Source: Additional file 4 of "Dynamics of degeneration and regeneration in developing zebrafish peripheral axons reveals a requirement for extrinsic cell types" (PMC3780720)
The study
The authors use a two-photon laser to cut axons of the posterior lateral line nerve, a sensory nerve running along the trunk and tail, in living, anaesthetised zebrafish larvae about three days old. They film the axons afterwards and test how other cell types influence what happens.

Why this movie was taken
It follows one labelled axon at high time resolution after cutting, with no other treatment mentioned. The larva carries HuC::GFP transiently (DNA injected at the one-cell stage), so GFP (shown in white) marks scattered single neurons; the rest of the nerve is presumably present but unlabelled. The axon was cut at 72 h after fertilisation. Single panel; each frame is a projection of a confocal stack, 20X objective, field of view about 500 µm (about 1 µm per pixel). Frames are stated to be every 2 min for 6 h, but the file has 120 frames, which would be 4 h, so the exact span is unsure. No clock or scale bar is seen in the first and last frames. The position of the cut and which end is nearer the cell body are not marked.

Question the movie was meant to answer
How does a cut axon change over time, and how are any changes distributed along its length?

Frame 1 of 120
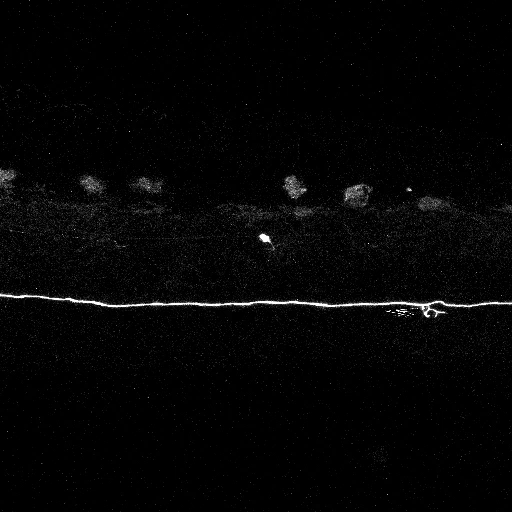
The posterior lateral line is a mechanosensory system. Its neurons sit in a ganglion behind the ear and send long axons along the flank to neuromasts, where side branches contact the hair cells that detect water movement. The axons travel in a nerve accompanied by Schwann cells, none of which are labelled here. Mosaic HuC::GFP fills what appears to be one axon, a smooth, uninterrupted process running along the trunk. A small side arbor, with a ring-like base against the shaft and a few fine tips, probably innervates a neuromast; the flecks beside it are probably movement during the scan, not axon debris.

An axon depends on its cell body for proteins, mitochondria and survival factors delivered by transport. In other work, the severed distal part stays intact for a lag period, then dismantles itself by Wallerian degeneration: NAD+ falls, calcium rises and proteases cut the cytoskeleton. The experiment asks when this axon breaks down, and whether it fails everywhere at once or in a sequence along its length.

The axon now shows no gap, swellings or beads, and its GFP is continuous, so the membrane and cytoplasm still look intact. The cut is probably outside the field, and this segment is probably the distal part in its lag phase, though the frame alone cannot show that. The compact bright cell above the axon carries a thin process, so it is probably another mosaic-labelled neuron, perhaps in the spinal cord; the dimmer rounded bodies are of uncertain identity.

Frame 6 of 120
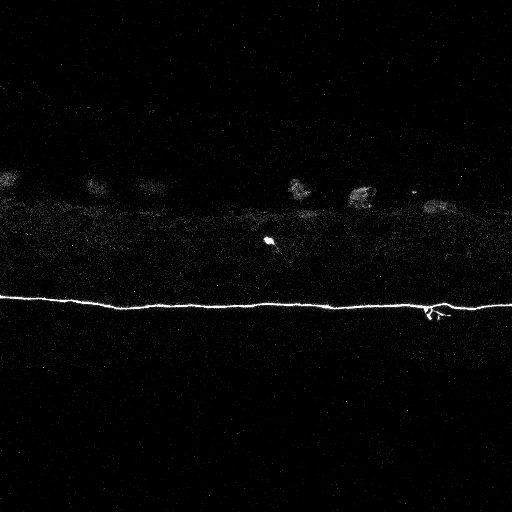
The axon stays intact through this interval, about 10 min at the stated frame rate (15 if the film spans 6 h). Its GFP runs unbroken along the whole visible length, with no swelling, thinning or beading, and the side arbor keeps its ring-like base and short branches. If this is the severed distal part, it is still in the lag phase. There, known work suggests the axon lives on the NAD+ and survival factors it already holds, such as NMNAT2, which is short-lived and runs down in cut neurites before they break up (PMC2811159). That decline would not show with a cytoplasmic GFP fill, so an unchanged outline does not mean an unchanged interior.

The flecks beside the arbor were gone by the next frame, and no axon piece is missing, so the arbor has not shed debris. One brief doubling of its branches also reversed at once and is scan movement.

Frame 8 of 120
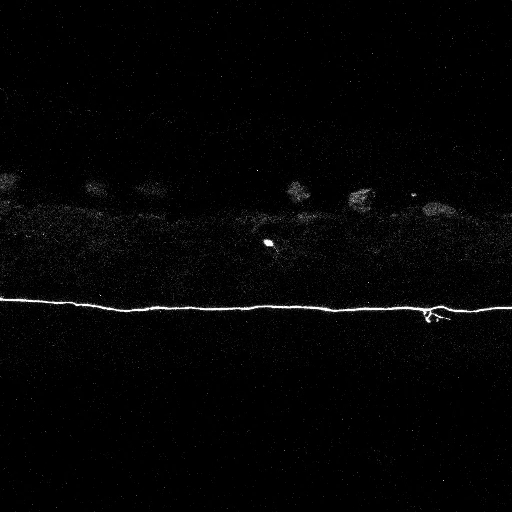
The axon did not visibly change over these two frames, about 4 to 6 min. Its GFP remains continuous along the visible trunk, with no swelling or break at either end, so if this is the severed part, the lag phase continues. The terminal branches of the side arbor also persist; their fine tips vary slightly from frame to frame, but too little to count as retraction or fragmentation. Neither the terminals nor the main shaft is therefore visibly failing first.

In other zebrafish sensory axons, a long quiet lag ends in fragmentation that is fast by comparison. A steady outline now fits that pattern, but it cannot tell how far the internal decline has gone. An axon still joined to its cell body would look the same, so its identity as the distal part remains a guess.

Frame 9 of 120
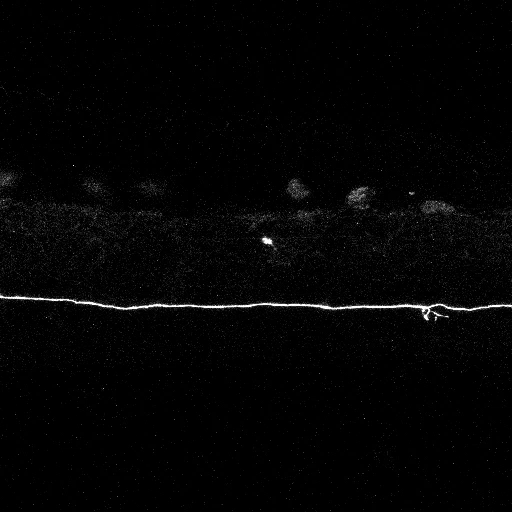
The axon did not visibly change over this single frame step, about 2 to 3 min. Its GFP still runs unbroken along the trunk without swellings, and the side arbor keeps its branches. The axon, the arbor and the surrounding cells all moved together by a few micrometres, so the larva or stage drifted and the axon itself did not retract or come under new tension.

If this is the severed part, its membrane is still sealed well enough to hold cytoplasmic GFP, and the shaft and terminals remain equally intact. That argues only that the breakdown step has not begun in this stretch; it says nothing about how much NMNAT2 or NAD+ is left. The small differences in the finest arbor tips are no larger than those between earlier frames, so they do not show terminals dying back first.

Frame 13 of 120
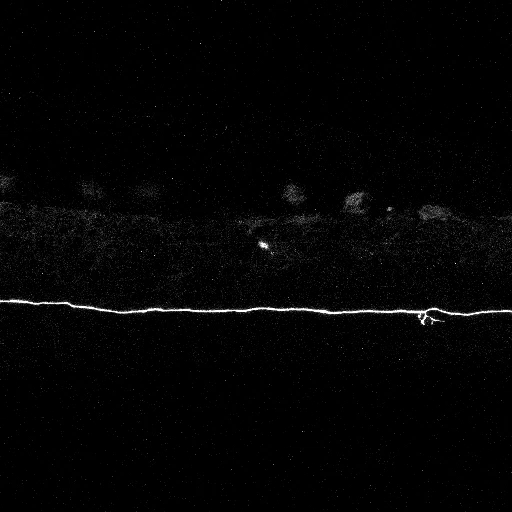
The axon remains whole over these four frame steps, about 8 to 12 min, so if it is the severed part, the lag phase continues. Its GFP runs unbroken without beads, and the side arbor keeps its branches. The slight sideways displacement is shared by the axon and neighbouring cells, so it is drift rather than retraction.

One small fluorescent body did move on its own. Among the dim rounded cells above the nerve, it had been stationary until frame 10, then travelled about 20 µm relative to them in three uneven steps of roughly 9, 3 and 9 µm, mostly along the trunk and partly toward the axon. Its faster steps reach about 3 to 5 µm/min. Such stop-and-go movement would suit a crawling leukocyte, perhaps carrying ingested or autofluorescent material, but the body could also be loose debris shifted by fluid. It remains nearly 100 µm from the axon, so nothing here links it to the injury. Phagocytes normally clear axon fragments, and this axon offers no fragments yet.

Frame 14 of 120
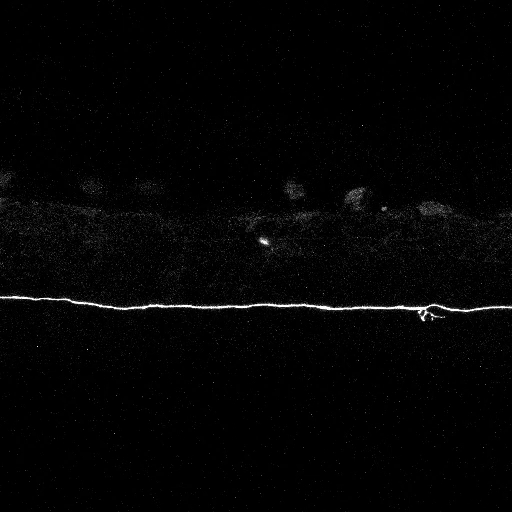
The axon is still intact after this single step of about 2 to 3 min: its GFP runs unbroken along the shaft, and the side arbor keeps its branches. If this is the severed part, the lag phase continues, with neither shaft nor terminals starting to fail. The axon and the cells above it shifted together by 3 to 4 µm, which is drift again.

The small fluorescent body kept moving independently. After allowing for the drift, it travelled about 6 µm, mostly along the trunk toward the nearest large rounded cell and slightly toward the axon. It holds roughly the same heading while its step length varies, which makes a crawling cell, probably a leukocyte, somewhat more likely than debris jostled at random, although unsteady fluid flow could also carry a particle this way. The body is still over 90 µm from the axon and its path runs mainly parallel to it, so it shows no clear recruitment to the injured nerve.

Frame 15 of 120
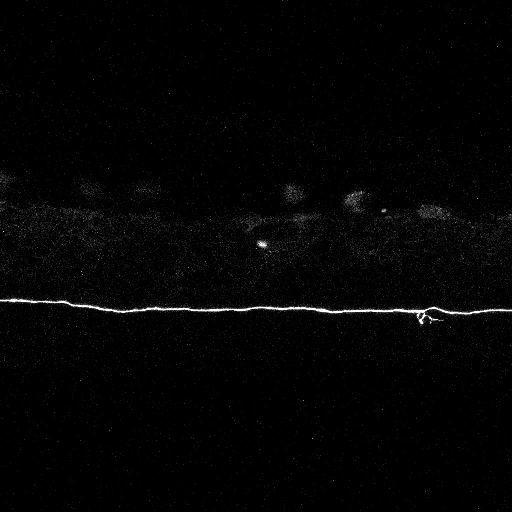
The axon has still not begun to break down after this step of about 2 to 3 min. Its GFP runs unbroken along the shaft, and the terminal branches of the side arbor keep the same pattern. If this is the severed part, its lag phase continues in both regions. The axon, arbor and overlying cells again shifted together by about 3 to 4 µm, so this is drift rather than retraction.

The small fluorescent body nearly stopped. Once the shared drift is removed, it moved about 2 µm or less, close to the measurement limit, and came no nearer to the neighbouring rounded cell or the axon. A pause would suit a crawling leukocyte, which often moves in bouts, but a drifting particle that has lodged would look the same. The pause argues against steady fluid flow, yet it also weakens the earlier case for directed crawling, so the body's identity remains open.

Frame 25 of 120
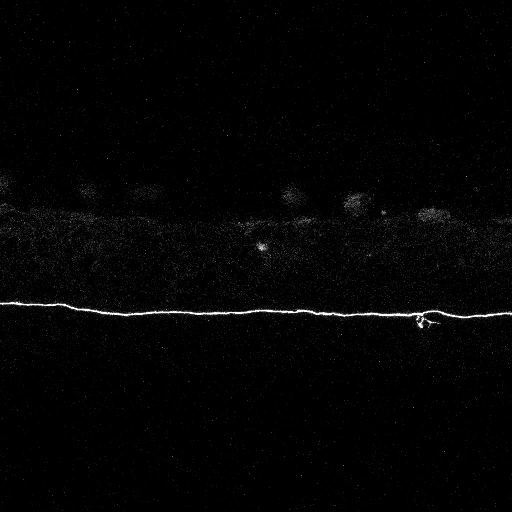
The axon is still intact after another 20 to 30 min, so if it is the severed part, the lag phase continues. Its GFP runs unbroken without beads, and the side arbor keeps its main branches, with only slight variation at the fine tips. Shaft and terminals therefore still show no order of failure. The slight waviness in mid-shaft is not accompanied by local swelling or narrowing, so it is not evidence of early breakdown. Whatever NMNAT2 and NAD+ have been lost, the axon has probably not crossed the threshold for cytoskeletal collapse.

The small fluorescent body stayed in place beside the large rounded cell throughout, apart from shared drift. So long a stop weakens the earlier suggestion of a crawling leukocyte and makes a lodged particle more plausible, although a resting cell remains possible. The compact cell above the axon is now much dimmer and its thin process is no longer visible. One rounded body faded as much, while another and the surrounding tissue faded far less; such uneven loss fits a slow focus change better than bleaching alone, so it is not good evidence that the cell is dying.

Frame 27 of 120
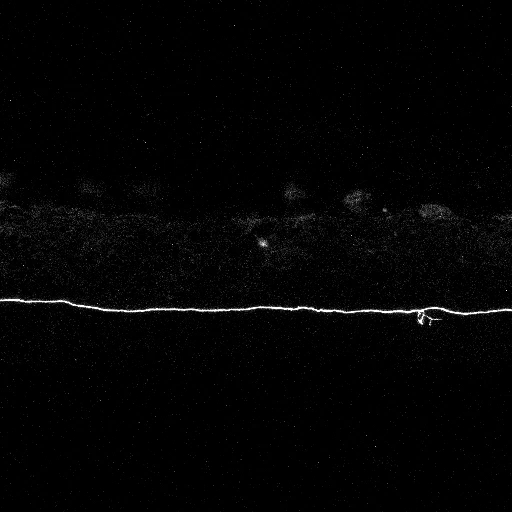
The axon did not visibly change over these two frame steps, about 4 to 6 min. Its GFP stays continuous along the shaft without beads or gaps, so if this is the severed part, the lag phase continues. The axon, arbor and overlying cells all moved together by about 3 µm, so this is drift again and not retraction.

The side arbor also keeps its branches. A short twig on its longer branch looks clearer now than before, which could be a terminal still extending slightly, but it is close to the resolution limit and no larger than earlier flicker. At least the terminals are not visibly dying back ahead of the shaft.

The small fluorescent body remains beside the large rounded cell, which adds a little to the case for a lodged particle or a resting cell over an actively crawling one.

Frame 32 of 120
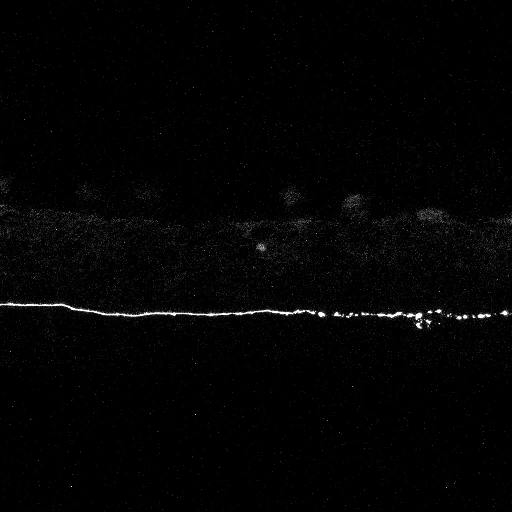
The lag phase has ended, and part of the axon is breaking apart in a way typical of Wallerian degeneration. The whole axon was still smooth at frame 29. One step later (2 to 3 min) the shaft around the side arbor had beaded over a long stretch, and by the following step that stretch was splitting into separate pieces. The arbor's branches were still recognisable when the shaft beaded, then broke into blobs, so the terminals did not die first here.

Roughly 190 µm is now fragmented, while the other 310 µm or so is still continuous. The pinch at the border is already there in the first beaded frame and has not moved since, so no travelling wave is resolved. GFP ran unbroken across that border beforehand, so it is unlikely to be the cut; both parts probably belong to one severed axon, with one side crossing its threshold earlier. NAD+ loss, calcium entry and calpain cutting of the cytoskeleton could cause this rapid collapse, but none is visible here.

The small fluorescent body moved again by about 6 µm as the shaft beaded, dimmed, and was lost from view a step later, probably leaving the imaged depth. That weakens the idea of a lodged particle. It was never near the axon, though unlabelled phagocytes would be missed.

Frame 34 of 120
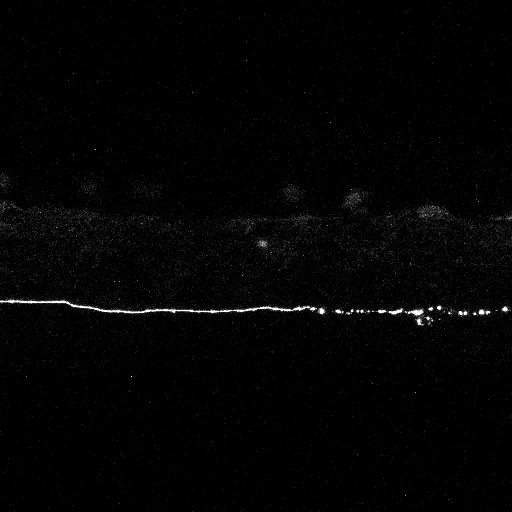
The broken stretch is moving from splitting to rounding up, while breakdown has not spread into the intact axon. Over these two steps (about 4 to 6 min), several elongated fragments beyond the side arbor became compact spheres and the gaps between fragments grew clearer. This fits membrane tension pulling pieces into spheres once microtubules and the submembrane skeleton no longer hold a tube. The fragments still hold GFP, so most have probably resealed rather than burst. The arbor's remains stay as a cluster of blobs, with no obvious loss of material that would indicate clearance.

At the border, the pinch that ends the continuous shaft sits exactly where it formed when the stretch first beaded, although the last 10 to 15 µm of shaft before it has grown lumpy. The collapse therefore took about 190 µm within a step or two and then stopped. The remaining shaft, about 300 µm, is still smooth, so a local difference in survival factors or calcium control may be holding it below threshold.

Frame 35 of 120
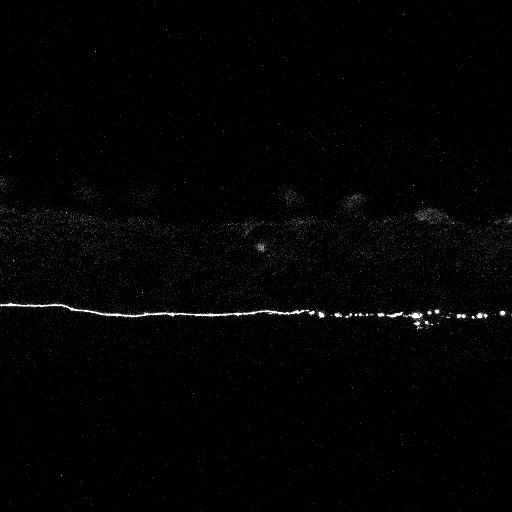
The collapse is still halted at its border over this single step (about 2 to 3 min). Once the shared drift of 3 to 4 µm is removed, the continuous shaft ends in the same place. Its last 10 to 15 µm are lumpy, as they already were, while the rest of the roughly 300 µm stays smooth and filled with GFP. The membrane there is probably still sealed and the cytoskeleton intact, so the neighbouring breakdown has not spread to it. A pause this abrupt, beside a stretch that failed within a step or two, argues that something local sets the limit, rather than the collapse simply slowing as it travels.

In the broken stretch, fragments keep their order and spacing, and the arbor's remains look slightly more separated into blobs, consistent with continued rounding. The fragments retain GFP and none is visibly carried away, so there is no sign of clearance by phagocytes yet.

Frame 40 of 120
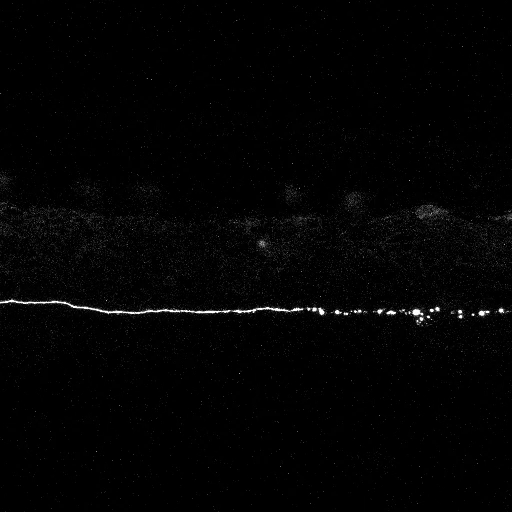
The broken stretch is still rounding up, and the border has stepped a short way into the surviving shaft. The end of the shaft held its place for the first two steps; then, around frames 37 to 38, a new narrow neck opened about 13 µm further back and has stayed there since. This is one small step within about 10 to 15 min, not a steady creep, and it took the segment that was already lumpy, so it looks like damaged membrane finishing its pinching. The remaining shaft, just under 300 µm, is still continuous, so it has probably kept enough NAD+ and calcium control to protect its cytoskeleton.

The elongated piece just before the side arbor contracted into more compact bodies, as expected when membrane tension acts on a resealed tube without internal support. Beyond the arbor, two fragments that lay in line now sit side by side across the nerve's course, so fragments can shift locally once detached. The arbor's remains are more separate and somewhat fainter, but the larger fragments persist, so there is no convincing clearance yet.

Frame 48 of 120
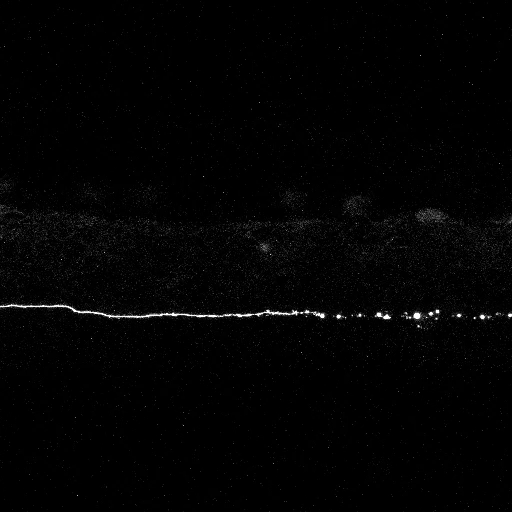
The surviving shaft is starting to lose its smooth outline near the break, although the break itself has not advanced over these eight steps (about 16 to 24 min): the narrow neck beside it stays in place. Roughly the last 50 µm of axon has gradually become uneven, with small bumps that persist from frame to frame. The cytoskeleton there is probably weakening, an early stage of beading in a segment approaching its own threshold; small membrane protrusions from a living stump would look similar. The remaining 250 µm or so stays smooth.

In the broken stretch, the smallest fragments are fading first. The arbor's remains shrink to a few faint specks, and minor beads along the shaft dim while large ones persist. Bleaching alone should not be so selective, so small pieces are probably leaking GFP or being taken up by unlabelled cells, though a focus shift could contribute.

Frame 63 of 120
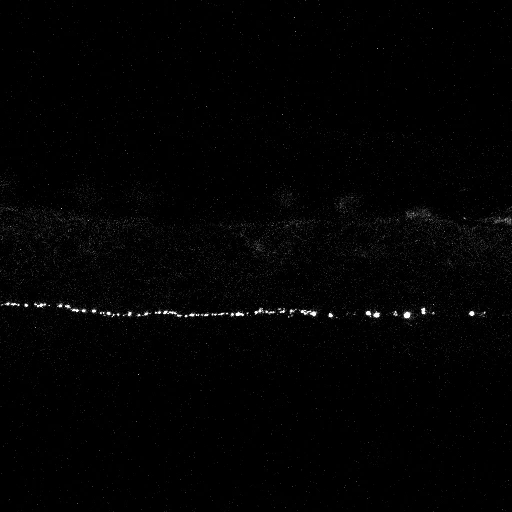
The rest of the axon has now crossed its own threshold and collapsed, giving a second abrupt, wave-like or near-simultaneous failure. The 30 to 35 µm nearest the old break went first, separating into beads by about frames 50 to 55, while the uneven shaft just behind it held on. The remaining 280 µm or so was still continuous at frame 59, was beaded across the whole visible length one step later, and is now splitting into pieces. A single step (2 to 3 min) is too coarse to read a direction; any wave must have run at roughly 100 µm/min or faster. In cut mouse axons a fragmentation wave is faster still, at least 24 mm/h (PMC549193).

Degeneration therefore progressed overall from the arbor side along the shaft, but in bursts about an hour or more apart. Survival factors or NAD+ probably fell below threshold at different times in different stretches. This argues strongly against a living stump and supports one severed axon.

In the older stretch, the arbor's remains and several small and mid-sized fragments have vanished while the largest persist. That fits clearance, probably by unlabelled phagocytes or neighbouring cells, though GFP leakage remains possible.

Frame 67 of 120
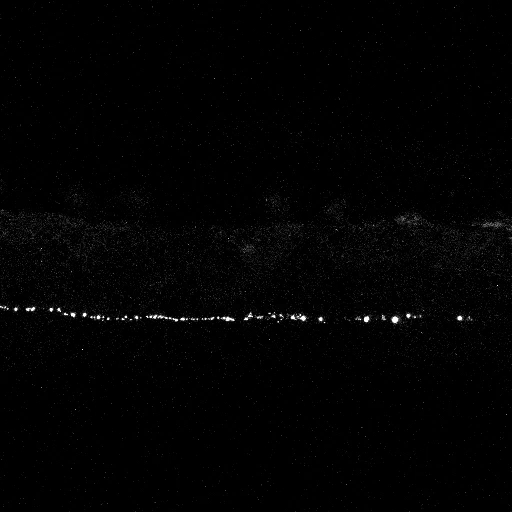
The newly collapsed 280 µm is maturing from a beaded string into separate pieces, as the first stretch did earlier. Over these four steps (about 8 to 12 min), several elongated pieces, especially farthest from the old break, became more compact and better separated, while closely packed beads remain elsewhere. That fits membrane tension rounding resealed fragments, and most of the GFP here is still present, so this stretch shows no obvious clearance.

In the older stretch, a sphere about 5 µm across dimmed over two or three steps and disappeared, while the larger one beside it stayed bright. The lost sphere faded roughly in place without moving into its neighbour, which argues against fusion. Either its membrane failed and GFP leaked out, or an unlabelled phagocyte engulfed it and acid quenched the GFP. Nearby, two stacked fragments spread apart along the nerve, so a cell may be handling debris there, though detached pieces can also shift passively. The loss of a mid-sized fragment beside a persisting one suggests removal fragment by fragment, not uniform bleaching.

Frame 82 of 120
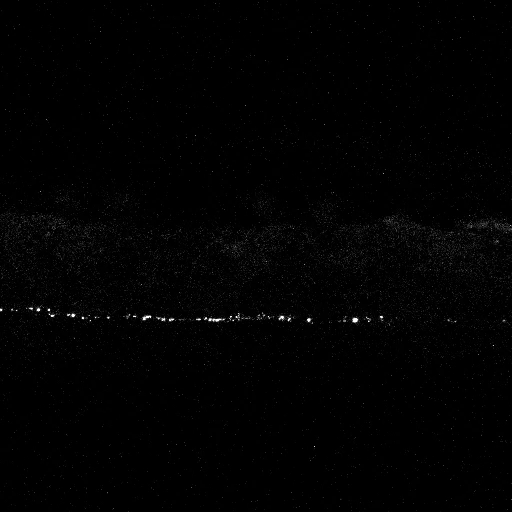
The system has moved from breaking the axon up to removing the pieces, and large fragments are no longer spared. Over these 15 steps (about 30 to 45 min), the largest sphere in the older stretch stayed bright through frame 75, shrank at frames 76 to 77 and broke into faint granules by frame 78. As it faded, its smaller neighbour moved about 9 µm over three or four steps into nearly the same place, so the faint remnant now there is probably the neighbour and not the large sphere. Another large sphere about 65 µm away faded to specks over the same few steps. One bright sphere between the large one and the old border persists, so neither bleaching nor focus explains the loss well.

Long stability followed by sudden loss in place suggests engulfment, with acid quenching GFP, or membrane rupture. The neighbour's shift as the sphere disappeared would suit a cell closing around both, but that cell is a guess; phagocytes are not labelled. In zebrafish trigeminal axons clearance rate depends on fragment size (PMC7957880), and here size seems to delay clearance without preventing it.

The newer stretch is now losing small beads too, opening gaps while denser clumps remain; some beads may also have merged. This selective loss follows collapse by about 20 steps or less, similar to the delay in the older stretch, so each stretch probably enters clearance on its own clock.

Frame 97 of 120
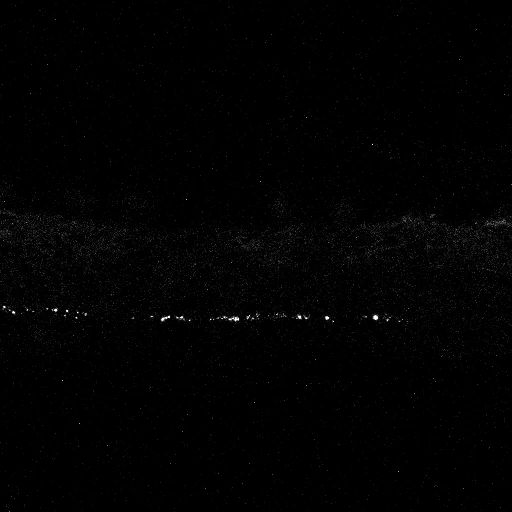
Clearance continues in patches, so the axon's remains are thinning rather than undergoing another collapse. Over these 15 steps (about 30 to 45 min), the newer stretch lost most of a run of small beads, gradually opening a nearly bare gap of about 50 µm, while the denser clumps just beside it stayed bright. The clumps themselves look more granular, as some linking pieces dimmed or split. Such local loss suggests unlabelled phagocytes or skin cells working on individual sites, although fragments there may instead have ruptured and leaked GFP; no engulfing cell is visible.

In the older stretch, the faint remnant of one formerly large sphere dimmed further and is now gone. Another remnant left the field with shared drift of nearly 20 µm, so its absence is not evidence of clearance. The bright sphere nearer the old border kept its size and brightness, so some resealed fragments can last well over two hours after collapse. Local access to phagocytes, or membrane stability, probably matters as well as fragment age and size.

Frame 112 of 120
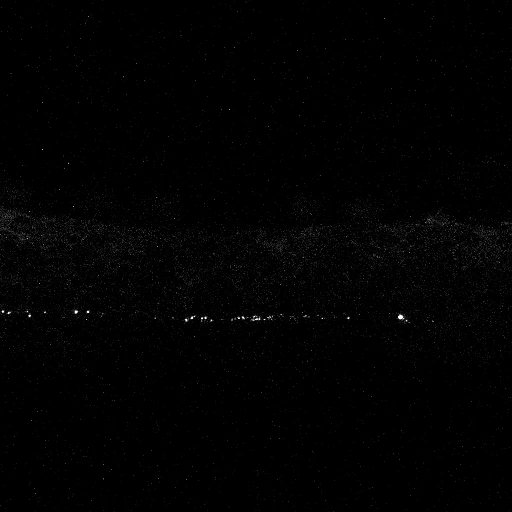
Removal continues fragment by fragment. Near the old border, a small cluster of fragments dwindled between about frames 99 and 107. A sphere about 25 µm further on was still bright at frame 105, shrank by 107 and is now a faint dot. The large sphere beyond it kept its brightness, so bleaching or a focus change is an unlikely cause.

One roaming phagocyte could have cleared the two neighbours in turn, since the distance and delay suit the crawling speed of a leukocyte. That is a guess, because no such cell is labelled, and separate membrane ruptures would look much the same.

The dense clumps of the newer stretch have dimmed and become more granular, with wider gaps between smaller pieces. They are probably being nibbled or leaking GFP while still breaking up. Fragments farther along that stretch are also fewer, though several compact beads persist. The whole row shifted by roughly 20 to 25 µm with the overlying tissue, so its displacement is drift and not transport of debris.

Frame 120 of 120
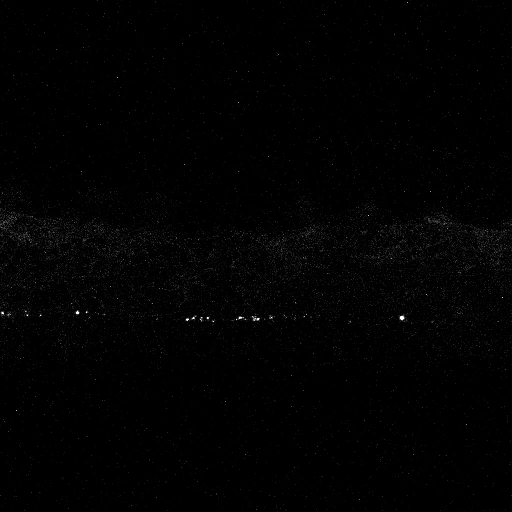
Clearance is still under way as the movie ends, with small remnants going first. Over these eight steps (about 16 to 24 min), the faint dot left by the sphere that shrank around frame 107 dimmed almost to nothing, and specks beside the large persistent sphere vanished. In the newer stretch, the sparse beads toward the old border faded. The two dense clumps keep their separation, and their weaker beads continue to thin while the brightest pieces stay. Engulfment with acid quenching of GFP, or leakage from ruptured fragments, would both do this.

The large sphere is still bright roughly three hours or more after its stretch collapsed, though it now looks slightly smaller, which slow bleaching could explain. Its membrane has probably resealed well, and it has probably not been digested by a phagocyte.

Overall, this axon stayed outwardly intact for about an hour or more, then fragmented in two abrupt bursts separated in time and place, followed by patchy removal of debris. Because the cut is not visible, that order cannot be assigned a proximal or distal direction here.

